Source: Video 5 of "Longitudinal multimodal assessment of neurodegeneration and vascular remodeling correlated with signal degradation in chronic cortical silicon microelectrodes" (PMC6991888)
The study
The authors fit adult male Thy1-YFP mice with a glass cranial window over the left motor and somatosensory cortex, with or without an implanted microelectrode, and follow vessels, neurons and electrical signals in the same animals for months.

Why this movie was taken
It shows how capillaries were measured in one window-only control mouse (no electrode), under isoflurane at each session. Imaging is label-free OCT angiography: bright pixels mean moving blood, so brightness depends on both vessel presence and flow, and anything above that blocks light lowers the signal. Each frame is a maximum projection of the deeper capillary network (focus about 300-400 µm below the window), registered over time. Left: whole map with the analysis square outlined (800 × 800 µm). Middle: that square alone (ROI), whose grey values are summed. Right: the same square thresholded to black and white, whose white pixels are counted. Printed times run from 1 dpi (day post-implantation) to 53 wpi (weeks); planned sessions were days 1, 4 and 8, then weekly to 6 months, then monthly, so frame spacing is uneven. Scale bars 200 µm.

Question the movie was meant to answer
Does the deep capillary network under a window change over about a year, and if so how, where and when?

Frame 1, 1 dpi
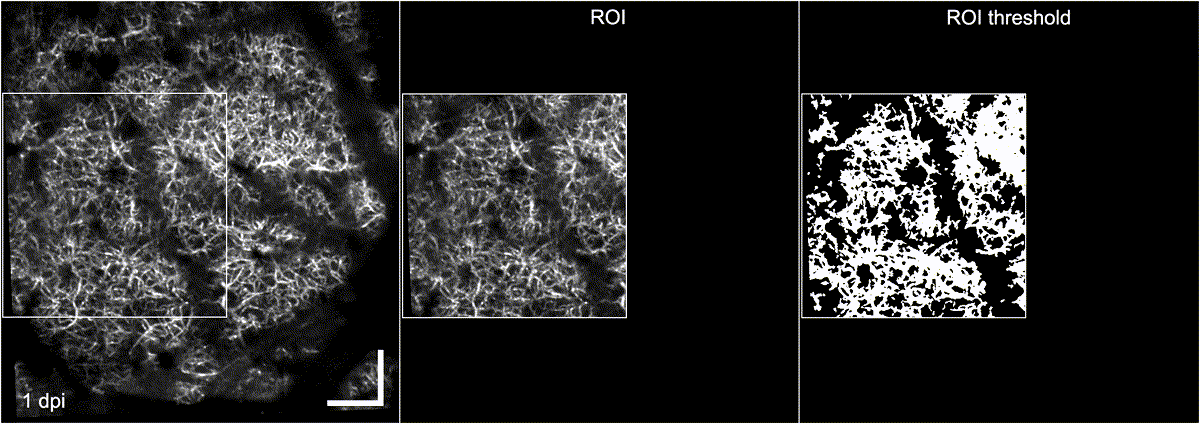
Capillaries of the mouse sensorimotor cortex form a continuous mesh at this depth, fed by arterioles that dive from the pial surface and drained by ascending venules. Endothelial tubes, wrapped by pericytes and astrocyte endfeet, carry red cells past neurons, delivering oxygen and glucose, while arteriolar smooth muscle and pericytes tune the flow. Moving red cells make the contrast, so a stalled capillary vanishes just as a lost one does. Isoflurane dilates cerebral vessels, so this is an anaesthetised flow state. In adult mouse cortex the mesh is known to change only slowly: obstructed capillaries that get pruned without replacement add up to about a tenth of the bed over 13 months (PMC5919759). The experiment asks what happens over a year when the skull is replaced by glass, without an electrode.

One day after surgery, the bed is already widely perfused: fine, interconnected capillaries fill much of the window, so the craniotomy has not shut down deep flow. Detected perfusion is uneven, merging into nearly solid white in one corner of the thresholded square and breaking into islands in the opposite one. Broad, branching dark bands are probably shadows of large pial vessels rather than capillary-free tissue, and some rounder gaps may surround penetrating vessels. Acute swelling, residual blood or meningeal inflammation could also dim patches, so this is a post-surgical starting point rather than an undisturbed baseline.

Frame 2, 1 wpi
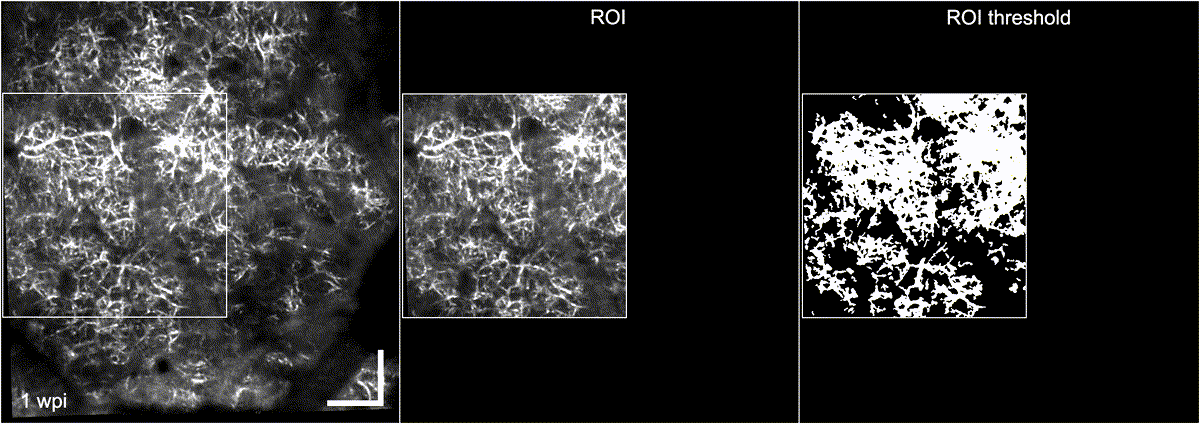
Detectable flow has redistributed over the first week rather than simply risen or fallen. In the half of the square that includes the already dense corner, the perfused area grows from about 48% to 61%, and capillaries merge into larger white areas. In the opposite half it falls from about 47% to 35%, and across much of the window beside the square the fine mesh has thinned to scattered segments over a grey haze. The total stays near 48%, but the white cutoff seems to follow each session's own brightness, so that total can't show an overall rise or fall.

A vessel arching from a gap at the square's edge to a fork beside a round gap, faint at 1 dpi, is now bright along its whole course. Dilation with faster flow would do this, though a slightly different focal depth could look similar.

Loss on this scale in a week of uninjured cortex would be surprising. Haze spreading over whole patches suggests that inflamed or swollen meninges probably scatter light above capillaries that still exist, although stalled flow remains possible. One dark band in the square has partly filled with capillary signal, supporting the earlier reading that it was largely shadow.

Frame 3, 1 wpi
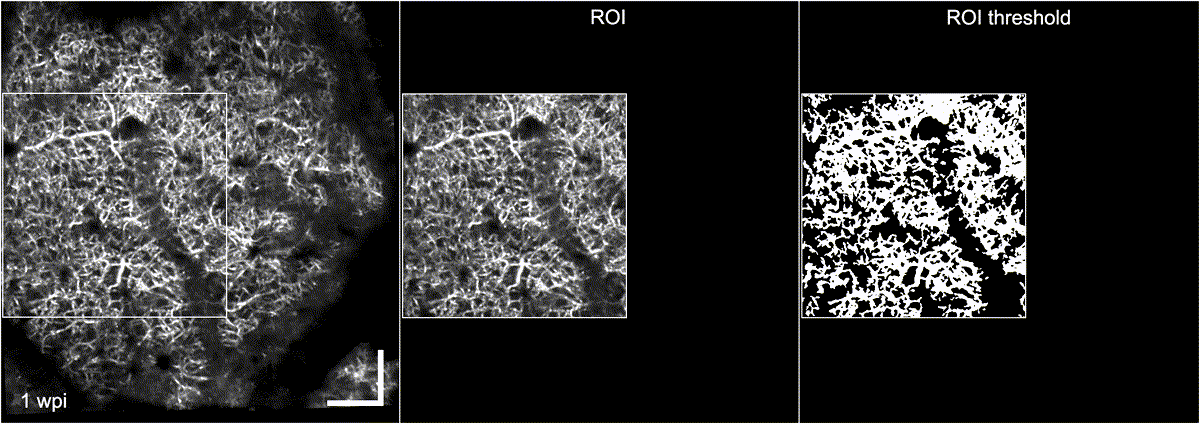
Capillary flow has become detectable again across most of the window, and its distribution is more even. Both sessions print 1 wpi but are probably days 4 and 8, so this took about four days. Where haze had left scattered segments, in the square's sparse half and in the neighbouring cortex, capillaries now form a fine, connected mesh.

In the square's sparse half, much of the returning mesh follows the pattern already there at 1 dpi, so most of these capillaries had persisted unseen rather than being rebuilt. Resolving meningeal swelling or residual blood probably cleared the light path, although restarted flow in stalled capillaries could contribute. Meanwhile, the formerly fused dense area has opened into separate loops. Early dilation may have eased there, but more even focus or transmission would look similar, so the earlier dilation reading is weaker.

The arching vessel, its fork and the round gap persist, with the arch still bright along its whole course. A sharp-edged diagonal band stands out again, consistent with a pial vessel's shadow. Recovery is not complete at the margin: along the window's upper edge, a notch that showed grey signal four days earlier is now black.

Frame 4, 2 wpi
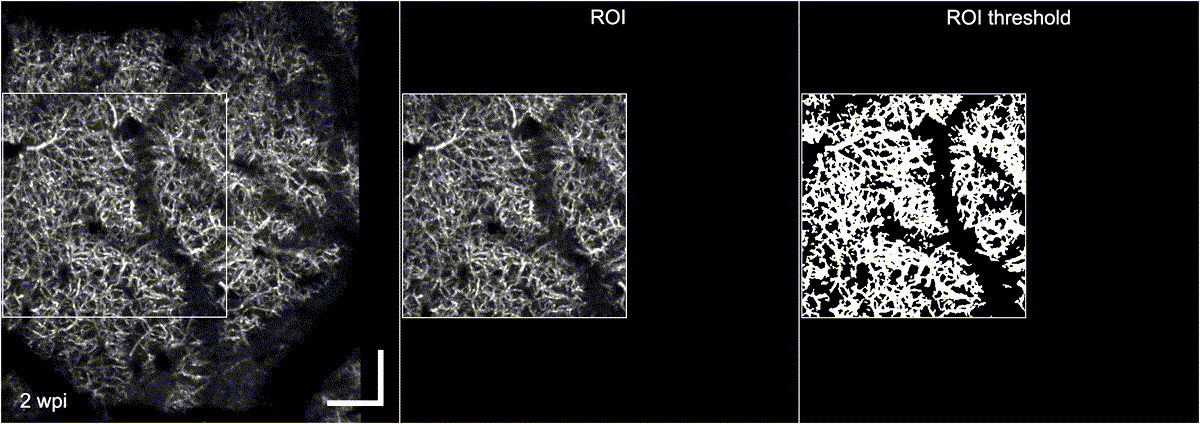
The capillary bed inside the square now looks settled: on both sides of the main dark band, perfused capillaries form a fine, fairly even mesh, and the square's lower left has filled in further. The arching vessel, bright along its whole course a week ago, is now a short segment beside the left-edge gap plus a piece at its fork, and a branched segment in the lower part of the square also stands out less. Their flow or calibre may have eased, but a small shift in projected depth could do the same.

The band itself has lost the capillary signal that crossed its upper part a week ago, and now runs unbroken across the square with a side branch. Selective pruning along such a smooth, branching course is unlikely. A pial vessel, probably a vein, casting a stronger shadow fits better, whether because it widened or because less scattered light blurs its edges. The round gap now joins this band, so my use of it as a separate landmark, possibly around a penetrating vessel, is doubtful.

Along the window's upper edge, the black notch has become a broad dark rim. Capillaries that were detectable there a week ago now end along a continuous border about 200 µm from the square. Capillaries failing one by one would not leave such a border, so something opaque, perhaps thickened meninges or bone at the craniotomy edge, is probably covering them; lost flow there is not excluded.

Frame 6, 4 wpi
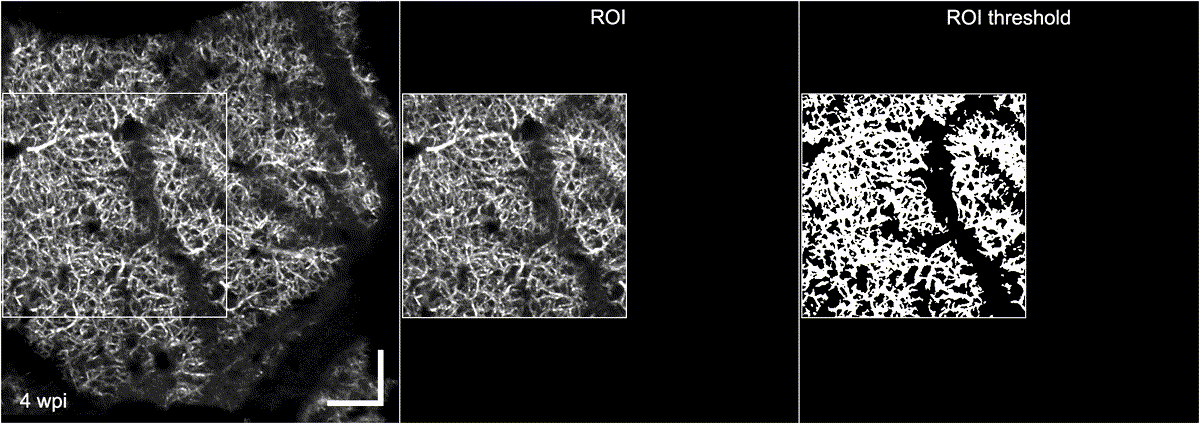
The capillary network is mostly holding its layout between weeks 2 and 4. The mesh stays continuous on both sides of the main dark band, and the band, its side branch and several small round gaps keep their places. Even the finer mesh largely matches between these sessions, which fits the slow turnover known in healthy adult cortex and suggests the large early swings belonged to recovery from surgery.

What changes is mainly the prominence of existing paths. The arching vessel, a short bright segment at weeks 2 and 3, can be followed again almost to the top of the band, along the course it showed in both first-week sessions, so it was never removed. Faster flow, dilation, a clearer light path or a slightly different projected depth could each do this. My week-2 suggestion that flow or calibre had eased now looks more like session-to-session variation.

The dark rim along the window's upper edge has hardly moved, still about 200 µm from the square. Capillaries newly visible beyond the square, near the window's far side, largely reflect a shifted imaging field, not growth. The lower margin remains dim.

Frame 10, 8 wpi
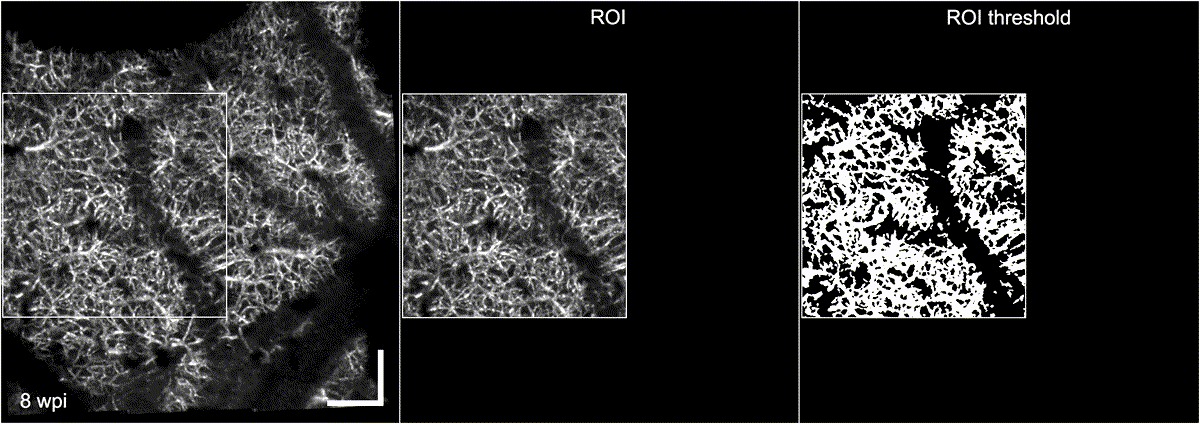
The capillary bed inside the square is essentially holding steady through the second month: the mesh stays continuous on both sides of the main band, and the band and several small gaps keep their places. That argues against ongoing large-scale loss or sprouting under the glass, although small losses and additions could cancel out unseen.

The arching vessel has faded back to a short bright segment beside the left-edge gap, probably through altered flow or projected depth rather than removal. More gradually, capillary signal has closed in on the dark side branch, which in the thresholded square is now narrower and broken by small islands. Light is probably reaching existing capillaries better there, perhaps because an overlying vessel narrowed or the depth shifted slightly; local new growth is possible but unproven.

Outside the square, the margins diverge. The dark rim along the window's upper edge has crept inward over tissue that was perfused a month ago, from about 200 to 150 µm from the square. This slow, continuous advance fits tissue growing in from the craniotomy edge, thickened meninges or bone, better than capillaries dropping out at random. Just below the square, by contrast, capillaries are if anything brighter than at week 4, so the window is not losing signal everywhere.

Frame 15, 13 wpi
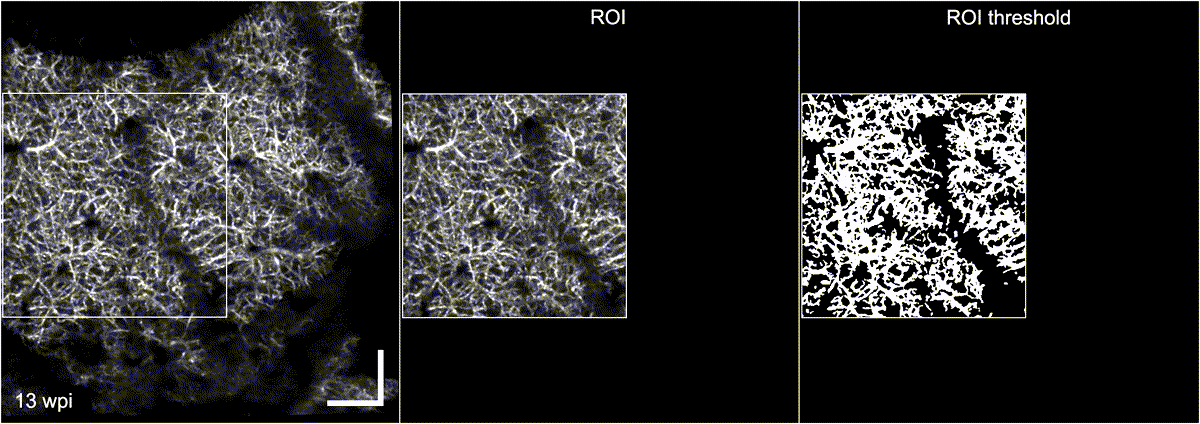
The capillary network keeps its overall layout through the third month, with no sign of progressive loss inside the square. Detected flow dipped patchily at week 9, most clearly at the square's upper and lower left, and recovered by week 10. That is too quick for widespread loss and rebuilding, so altered flow under anaesthesia, light transmission or depth is likelier.

The dark side branch filled substantially after week 9 and is now mostly a compact gap, though a few sessions can't show that this will last. The main band's upper part has also narrowed, and shadows beside the square have faded, but largely in the latest session. Such filling strengthens the shadow reading. Pial vessels may have narrowed, although a changed projection depth could explain the latest step and the finer-looking mesh.

Bright vessels now converge on the left-edge gap, which probably surrounds a penetrating arteriole or venule. The capillaries below the square, bright at week 8, dimmed at week 9, held through week 12 and fell sharply at week 13; faint mesh is still visible, favouring weakened detection over complete loss. At the opposite edge, the dark rim creeps on more slowly and now lies about 130 µm from the square.

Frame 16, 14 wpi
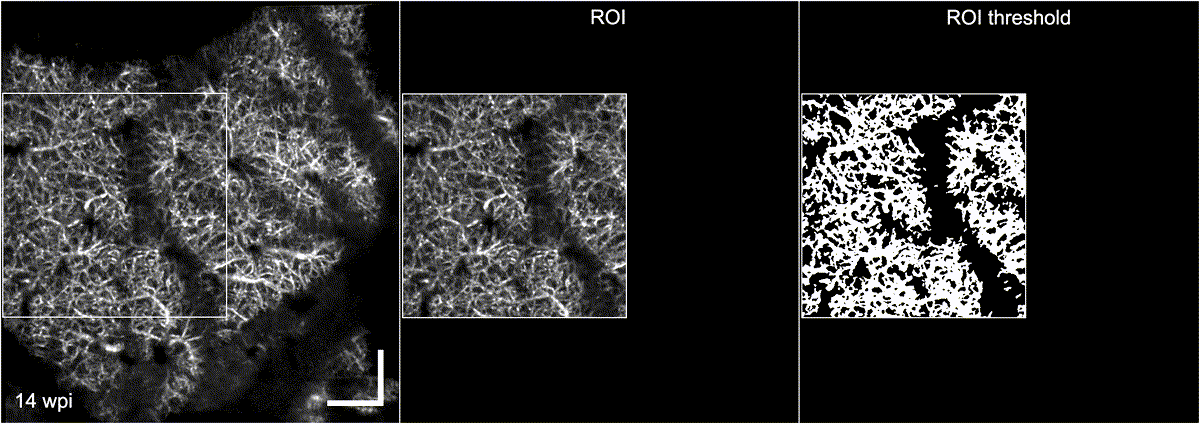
Capillaries below the square, which had dimmed since week 8, are detectably perfused again: within about a week, scattered faint segments there have become a connected mesh. Its segments follow the pattern seen there at weeks 8 and 12, so most of these vessels had persisted, with flow or signal too weak to detect, rather than regrown. A clearer light path or a shifted projected depth is the simplest explanation, though restored flow could contribute. Recovery is partial, because the margin toward the lower right stays dark.

The main band's upper part has meanwhile widened again, from about 80 to 115 µm, with shadow spreading along the square's top edge. That reverses last session's filling, so the pial-vessel narrowing I suggested there now looks less likely. The fine mesh in the square also resembles weeks 10 and 12 more than week 13, which points to a slightly different layer being projected. Short, thick segments brighten beside gaps in and below the square, probably branches of penetrating vessels entering the imaged depth or carrying faster flow. Elsewhere in the square, the mesh remains continuous, with no sign of sustained loss.

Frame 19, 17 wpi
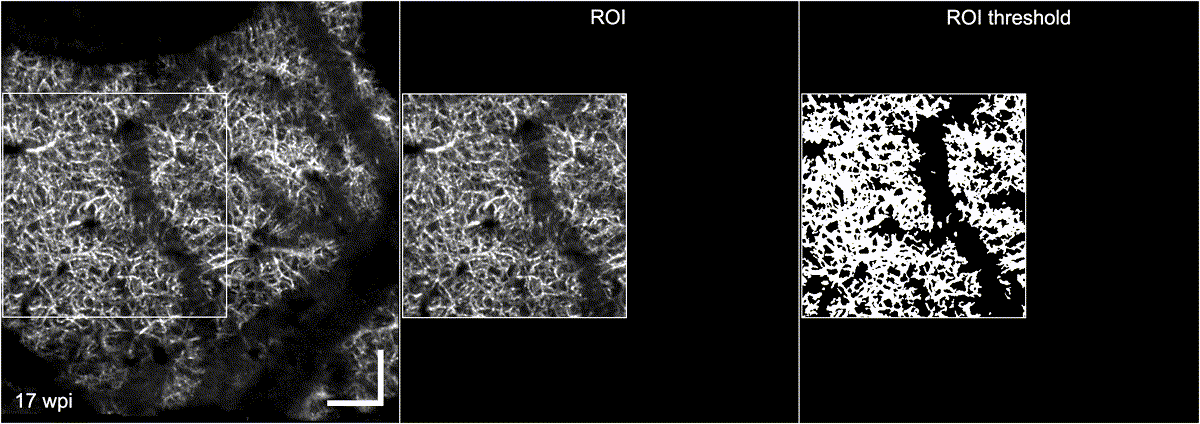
The capillary network in the square is holding steady through the fourth month. The main band, the left-edge gap with its bright vessel and the gap beside the band's midpoint all keep their places, and a continuous mesh fills the tissue between them. Its finer pattern switches back and forth: weeks 15 and 17 resemble week 13, while week 16 resembles week 14. Capillaries could not be pruned and rebuilt identically each week, so neighbouring sessions are probably sampling slightly different layers of one persisting network. At week 15, a blank strip along the square's left edge is the limit of the imaged field; it would lower the pixel count without any vessel loss.

Below the square, the perfusion I described as recovered at week 14 did not last: by week 15 the mesh was dimming again, and it is now patchy. The thick segments beside gaps there and in the square faded too. Such quick reversal favours changing light transmission, projected depth or flow over growth and pruning. The dark rim along the window's upper edge has scarcely moved, staying about 120 µm from the square.

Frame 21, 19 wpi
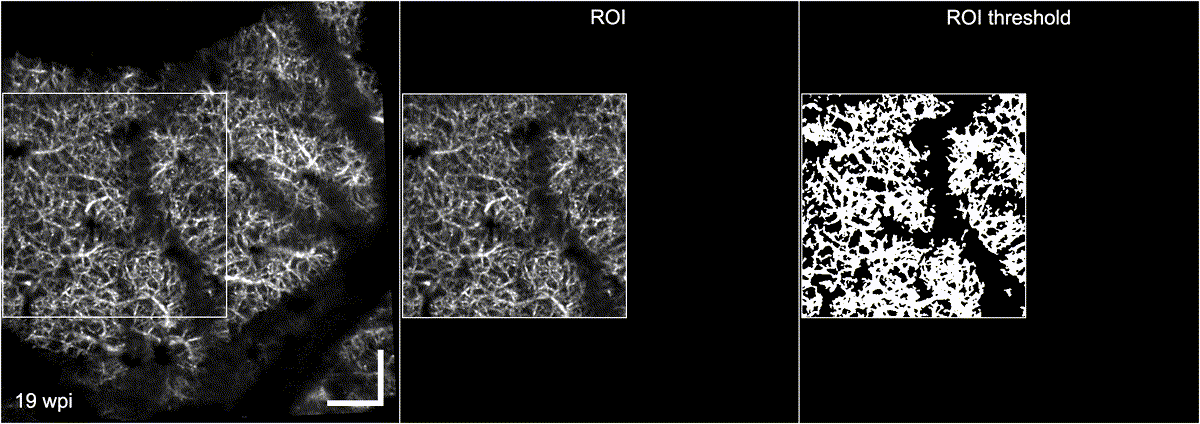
The capillary network keeps its layout through week 19, but detected flow is weaker and patchier, with the square about a fifth dimmer than at week 17. In the square's left half the thresholded mesh has opened into larger loops, while the grey mesh still crosses many of those spaces, so capillaries too faint to pass the cutoff explain this better than pruning.

Prominence has shifted among larger branches. The vessel at the left-edge gap is fainter than at week 17, while a curved segment above the gap beside the band's midpoint, one near the square's lower edge, and others beyond the square brightened by week 18 and mostly persist. The finer mesh at weeks 18 and 19 matches weeks 14 and 16 better than week 17, so the projection has probably returned to the other of the two layers. That would change which branches stand out without any vessel changing, though local flow may contribute.

The main band lost its remaining islands at week 18, then a few capillaries reappeared along its edge. The midpoint gap joins it again through a dark channel, so the filling there by week 13 was not lasting. Below the square, signal has fallen no more than it has inside it.

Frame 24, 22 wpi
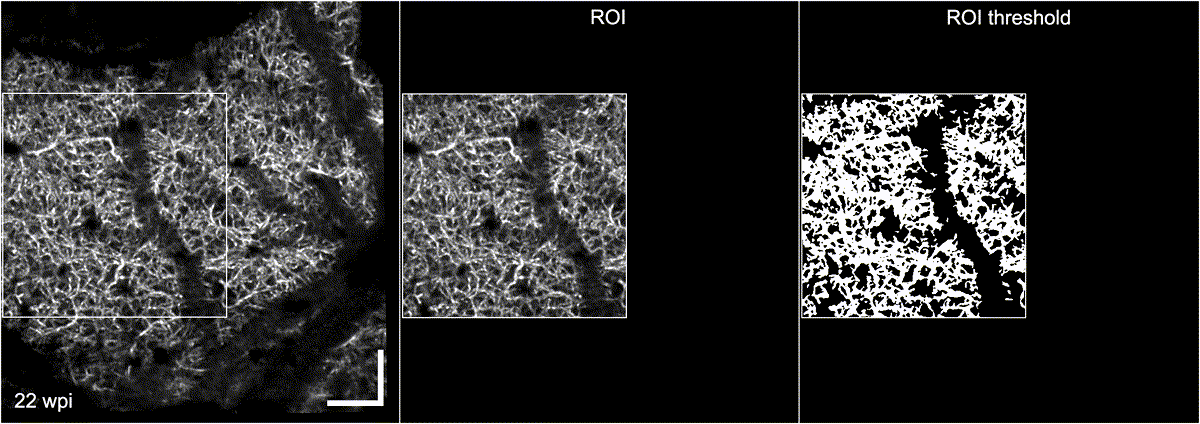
The capillary network still holds its layout through week 22, and most of the visible change arrives in the last session. The arching vessel from the left-edge gap is bright again almost to the main band, along the course seen in both first-week sessions and at week 4. It was therefore probably never removed; it may be a branch of a penetrating vessel that enters the projected depth, or carries faster flow, only in some sessions.

In that same week the main band narrows to a smoother strip, mesh largely closes the channel between it and the midpoint gap, and a dark slit in the square's lower left fills. The curved segment above the midpoint gap, and the one near the lower edge, have lost prominence. The finer mesh itself now resembles weeks 4 and 17 more than it does week 21. A network remodelled in one week would not return to a months-old pattern, so a shifted projected layer explains these gains and losses best, although altered flow could contribute.

Below the square, faint mesh persists, again favouring weak detection over complete loss. The dark rim along the window's upper edge is still about 100 µm from the square; faint flecks now show behind it, so some moving blood is detected there.

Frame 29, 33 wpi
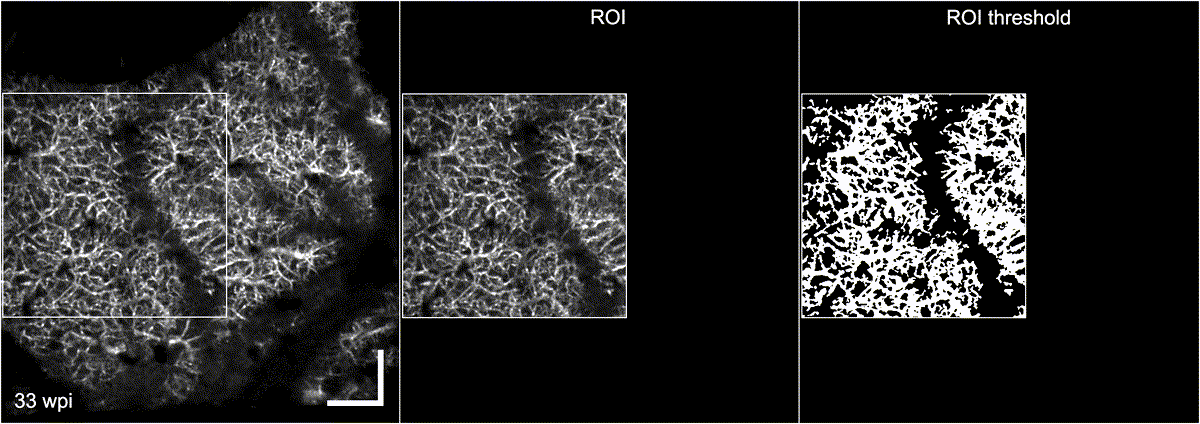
The interior capillary network still holds its large-scale layout through week 33, but the dark rim along the window's upper edge has now almost reached the square. It lay about 85 µm away at week 25 and about 35 µm at weeks 29 and 33. Perfused area in the strip just inside that edge, around half at week 25, is down to about a third, an early sign that the advancing border is starting to dim capillaries there.

The arching vessel was already reduced to short segments at week 23 and has not been bright along its full course since. The finer mesh at week 23 likewise returned to its week-21 pattern, and the main band's week-22 narrowing reversed, which again fits a changing projected layer or flow better than repeated removal and rebuilding.

By week 33, branching segments stand out more against the finer mesh, especially along the band's far side, where capillary signal closes in on its lower course. Strands also cross much of the midpoint gap, while the square's upper left is patchier. Faster flow, slight dilation, a depth shift or a weaker overlying shadow could explain this; local remodelling is possible, and sessions now four weeks apart leave more time for it to go unseen. Below the square, mesh remains detectable, so those capillaries were not all lost.

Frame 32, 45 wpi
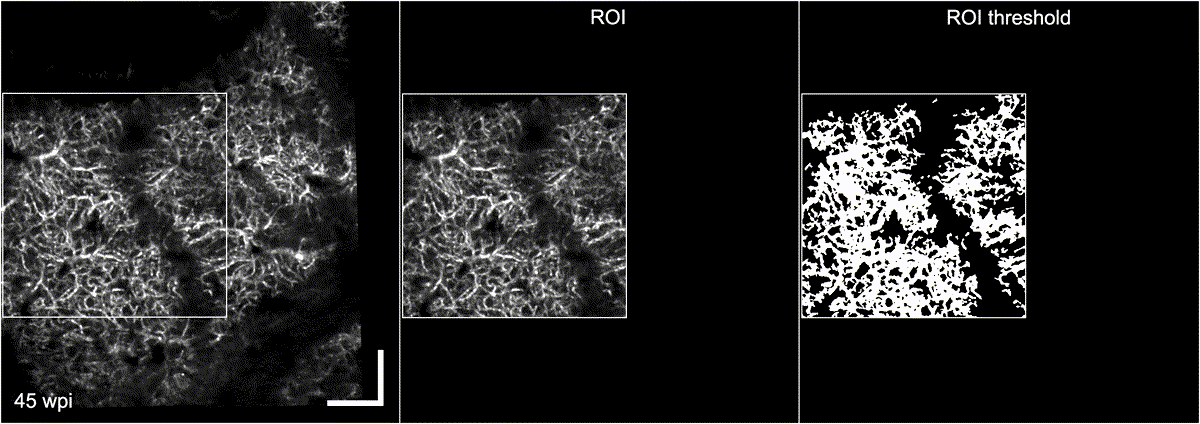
The dark rim has crossed into the square, and capillary detection retreats behind it along the upper edge, in the same direction overall between weeks 33 and 45. Perfused mesh nearly reached that edge at week 33; the rim touches it at weeks 37 and 41, and by week 45 a blank strip about 50 µm deep spans most of it. This continues the slow inward creep across the window seen since week 2. Regrowing bone or thickening meninges, known under long-term cranial windows, could be blocking light; local capillary loss or slowed flow remains possible.

Across the main band, the far-side mesh also opens into wider gaps over these sessions, reversing week 33's prominence, although faint grey vessels still cross some of them. Meanwhile, the patchy upper left filled by week 37, apart from its edge, and the left-edge vessel is bright again at week 45, so flow has not fallen everywhere. The remaining mesh and midpoint gap keep their layout, favouring regional masking or flow changes over general capillary loss.

